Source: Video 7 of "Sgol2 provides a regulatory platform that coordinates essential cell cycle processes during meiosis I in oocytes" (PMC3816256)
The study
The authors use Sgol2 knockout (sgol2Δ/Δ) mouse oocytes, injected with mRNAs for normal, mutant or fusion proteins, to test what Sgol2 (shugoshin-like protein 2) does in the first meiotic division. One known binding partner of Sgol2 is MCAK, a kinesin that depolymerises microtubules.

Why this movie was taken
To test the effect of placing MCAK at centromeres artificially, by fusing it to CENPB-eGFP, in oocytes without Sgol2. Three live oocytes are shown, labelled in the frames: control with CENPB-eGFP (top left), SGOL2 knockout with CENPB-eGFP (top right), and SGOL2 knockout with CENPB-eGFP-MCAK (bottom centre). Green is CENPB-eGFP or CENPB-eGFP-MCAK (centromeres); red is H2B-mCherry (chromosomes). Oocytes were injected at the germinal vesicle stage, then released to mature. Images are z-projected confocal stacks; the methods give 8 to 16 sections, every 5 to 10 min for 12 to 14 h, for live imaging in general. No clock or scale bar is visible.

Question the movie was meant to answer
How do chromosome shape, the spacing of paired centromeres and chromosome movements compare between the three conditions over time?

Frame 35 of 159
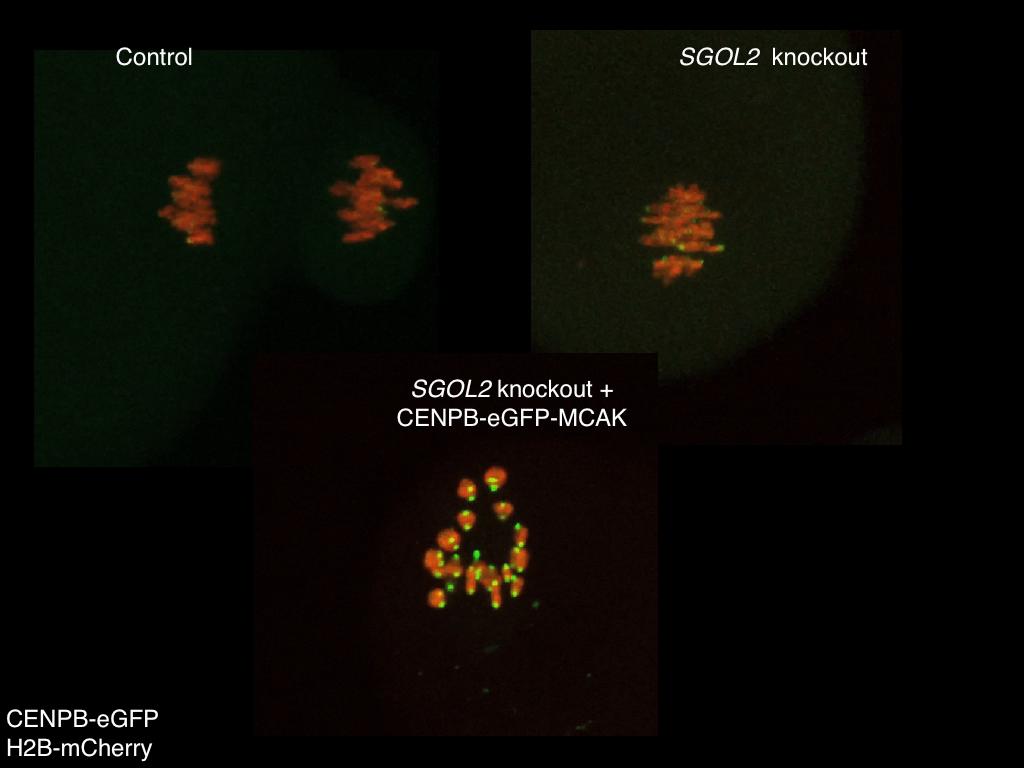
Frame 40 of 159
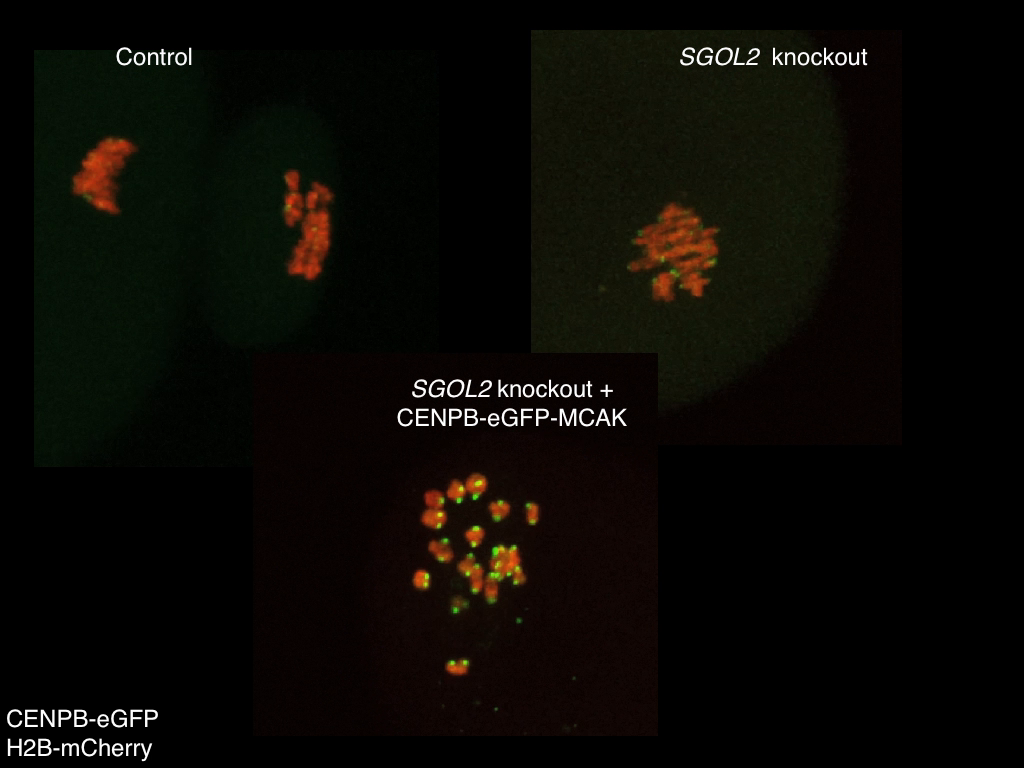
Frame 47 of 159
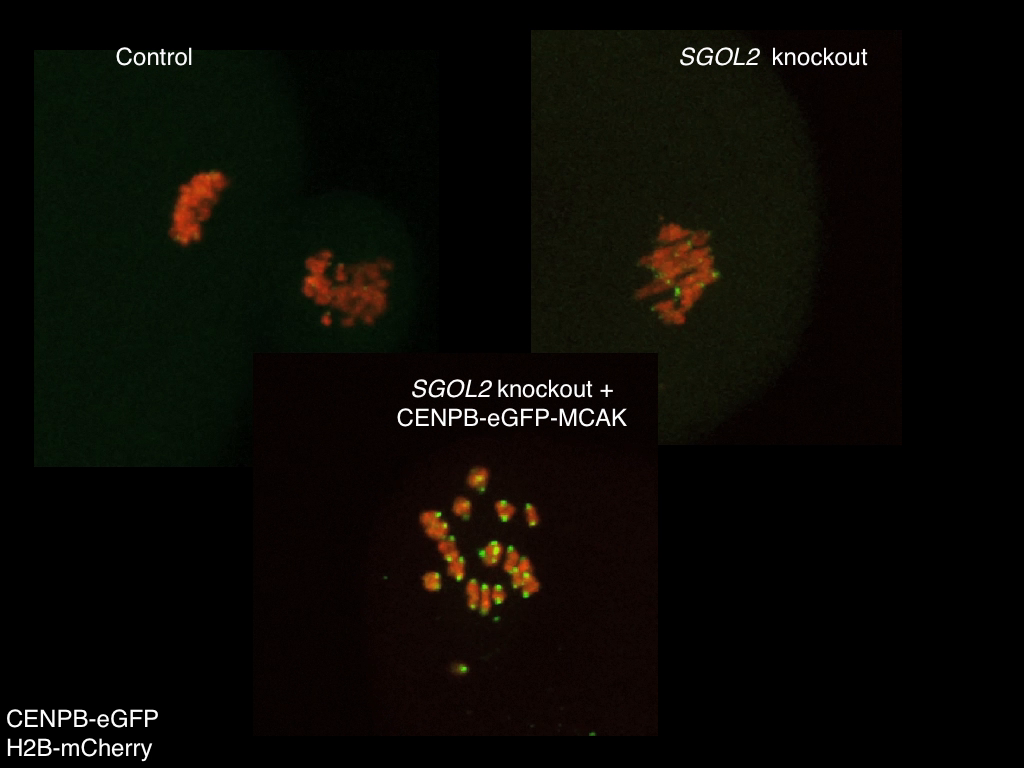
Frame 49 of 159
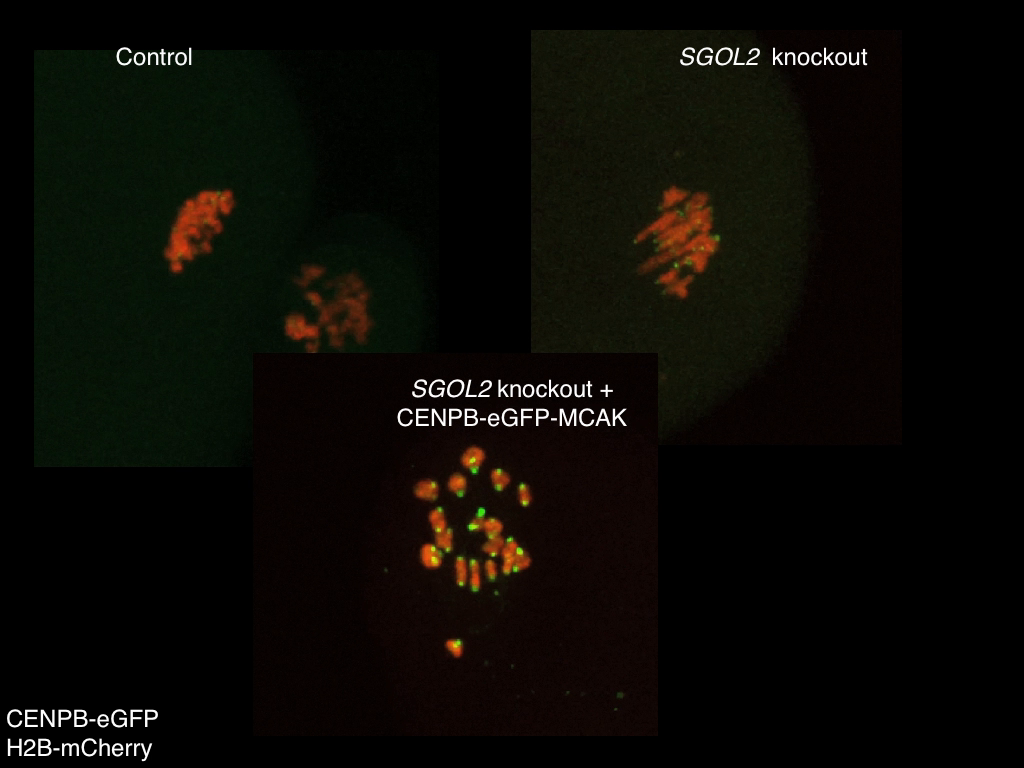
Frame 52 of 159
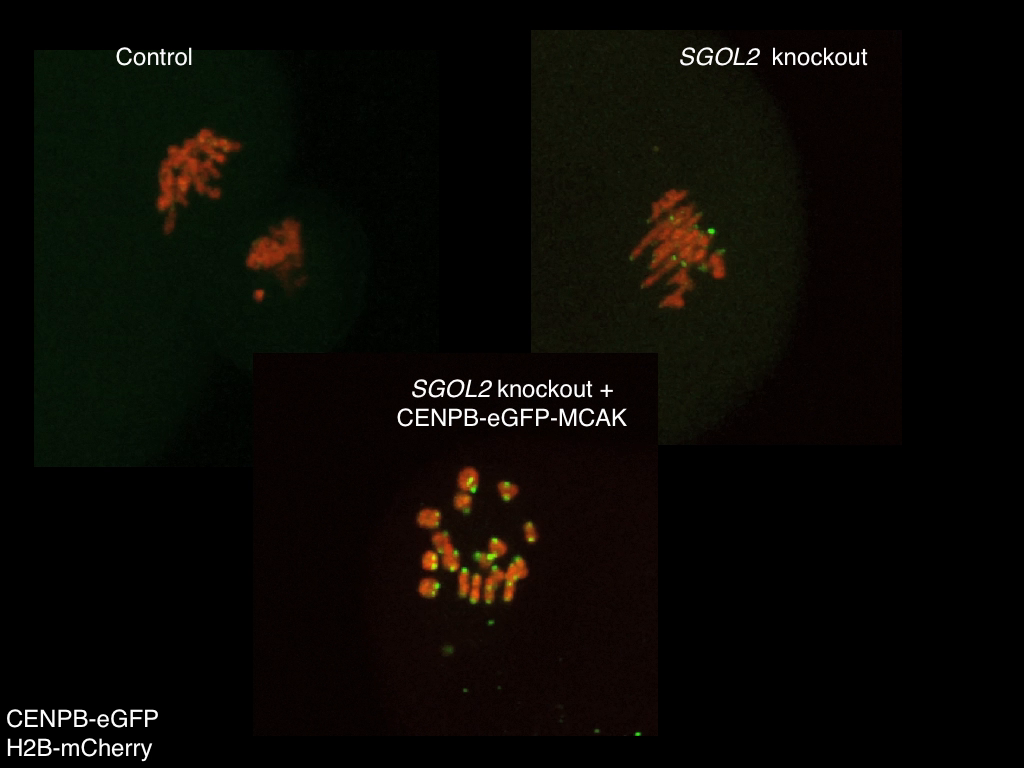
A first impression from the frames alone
Tethered MCAK goes with short, mobile bivalents on a persistent hollow ring, not just a less stretched plate. Frames: plain knockout bivalents are long parallel rods, while CENPB-eGFP-MCAK bivalents are short or round. The latter go from scattered (1-13), to a clump (22-30), to an open ring or U around a chromatin-poor centre (35-64). Many keep both foci facing inward. Established: normal mouse oocytes pass through a prometaphase belt. Inference: tethered MCAK removes the stretching but may hold the oocyte in a belt-like state, with bivalents on the spindle surface that cannot keep end-on biorientation. This would be overcorrection rather than replacement of Sgol2's MCAK function.

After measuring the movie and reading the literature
Chromosome ring lasts until division in one egg
In one filmed mouse egg (1 of 1) lacking Sgol2 but with the kinesin MCAK forced onto its centromeres, short paired chromosomes lay in an open ring right up to the moment they separated, whereas four other filmed eggs had no open centre at their last sampled stage before separation, though mostly seen from the side.

The tests that would settle cause could not be run: 3D stacks with a spindle marker, several oocytes, motor-dead MCAK, and the fusion in wild type. The claim rests on one oocyte (1 of 1).

Mouse bivalents normally gather as a belt on the spindle surface, then move inward, biorient and stretch. In this oocyte the open ring is real. Frames 35-64 are 13 distinct time points after removing repeats. Central chromatin density is 0.28-0.69 of the set's mean at 12 of them, against shuffled medians of 0.77-1.07, and is nominally significant at 9 of 13. Earlier scattered frames do not differ from shuffles.

Several measurements went against the first reading. Centromeres show no inward bias: 36% inward, 30% outward. The ring is not unusually long-lived or uniquely deep: the control of Video 1 and knockout of Video 2 have early rings spanning at least as many images, down to 0.64 and 0.42. What differs is lateness: this ring is still open just before anaphase, while 4 of 4 other measured oocytes read 1.22-1.25 at their last sampled stage. Those plates are mostly side-on, which inflates filling, so the contrast is only moderately secure.

At frame 66 the separating halves overlap and then slide apart, so the spindle was seen substantially end-on. That makes a hole visible but does not create one: face-on metaphase II plates in the same movie are filled, 0.96-1.17, though a face-on meiosis I plate was unavailable.

The paper anticipates most of this. It plots the shortening, says CENPB-eGFP-MCAK did not accelerate biorientation, and shows abnormal attachments in over 90% of 30 fixed oocytes, with bivalents on the spindle flank. It pictures the spread U-shaped set but, in what I read, does not describe a ring.

'Overcorrection' is the weaker part. Bivalents rescued with Sgol2 or H150E are equally short, yet fill their plates. I favour, as inference, two joint causes: Sgol2's MCAK-independent role in end-on attachment is absent, and tethered MCAK removes stretching. Some lower bivalents look bioriented, so the state is mixed.

The nearest opened parallel is the Kif11-haploinsufficient oocyte, where weak pulling leaves unstretched bivalents in the outer spindle. What remains new is a measured ring open until anaphase in one oocyte. A filled meiosis I plate at the same tilt reading as hollow would refute it.

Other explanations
(a) Overcorrection: excess tethered MCAK activity itself destroys K-fibres, about 20%. For: bright fusion, length below control. Against: short rescued bivalents in V3 and V5 without a lasting ring; knockout alone already has over 90% abnormal attachments. Not excluded: no motor-dead or wild-type control. (b) Ordinary plate seen face-on or tilted, about 10%. For: axis near optical at anaphase, and all filled late plates in V1-V5 are mostly side-on. Against: density 0.28-0.69 against shuffles; face-on MII plates filled, but MII is not MI. (c) One odd or delayed oocyte, about 10%: not excluded with n=1, though the paper calls it representative and Fig 8B shows others with peripheral bivalents. It divides after control (by 35) and before knockout (about 76); whether the panels share a clock is unknown. (d) Central bivalents missed by incomplete depth, under 5%: 29-39 foci found against 40 expected, so a few may be missing or merged.

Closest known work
Nearest besides the source: PMC12457643 (opened by passages), Kif11-haploinsufficient mouse oocytes. Same: weak pulling leaves unstretched bivalents in the outer spindle; with fl/del most are unstretched and preferentially outer; it also describes the normal belt. Differs: other motor, spindle elongation impaired. PMC3816256 (source, opened): same oocytes, shortening, failed biorientation and lateral attachment; ring pictured but not described. PMC5832872 (abstract only): lateral attachments in the mitotic prometaphase rosette. PMC3748344 (abstract opening only): lateral to end-on conversion needs CENP-E and MCAK. No match in seven searches. Left as new: only the measured open ring up to anaphase, in one oocyte.

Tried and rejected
Radial position and direction of foci: no inward bias. Ring duration as the difference: rejected, early control and knockout rings are not shorter. Repeat frames: corrected. Largest empty circle agrees overall (9 of 13) but not always at the same frames as density; it also crosses p<0.05 once earlier, at frame 28. Main-movie knockout plate as comparison: side-on, rejected. Correction to my first draft: empty circle is 9 of 13, not 8.

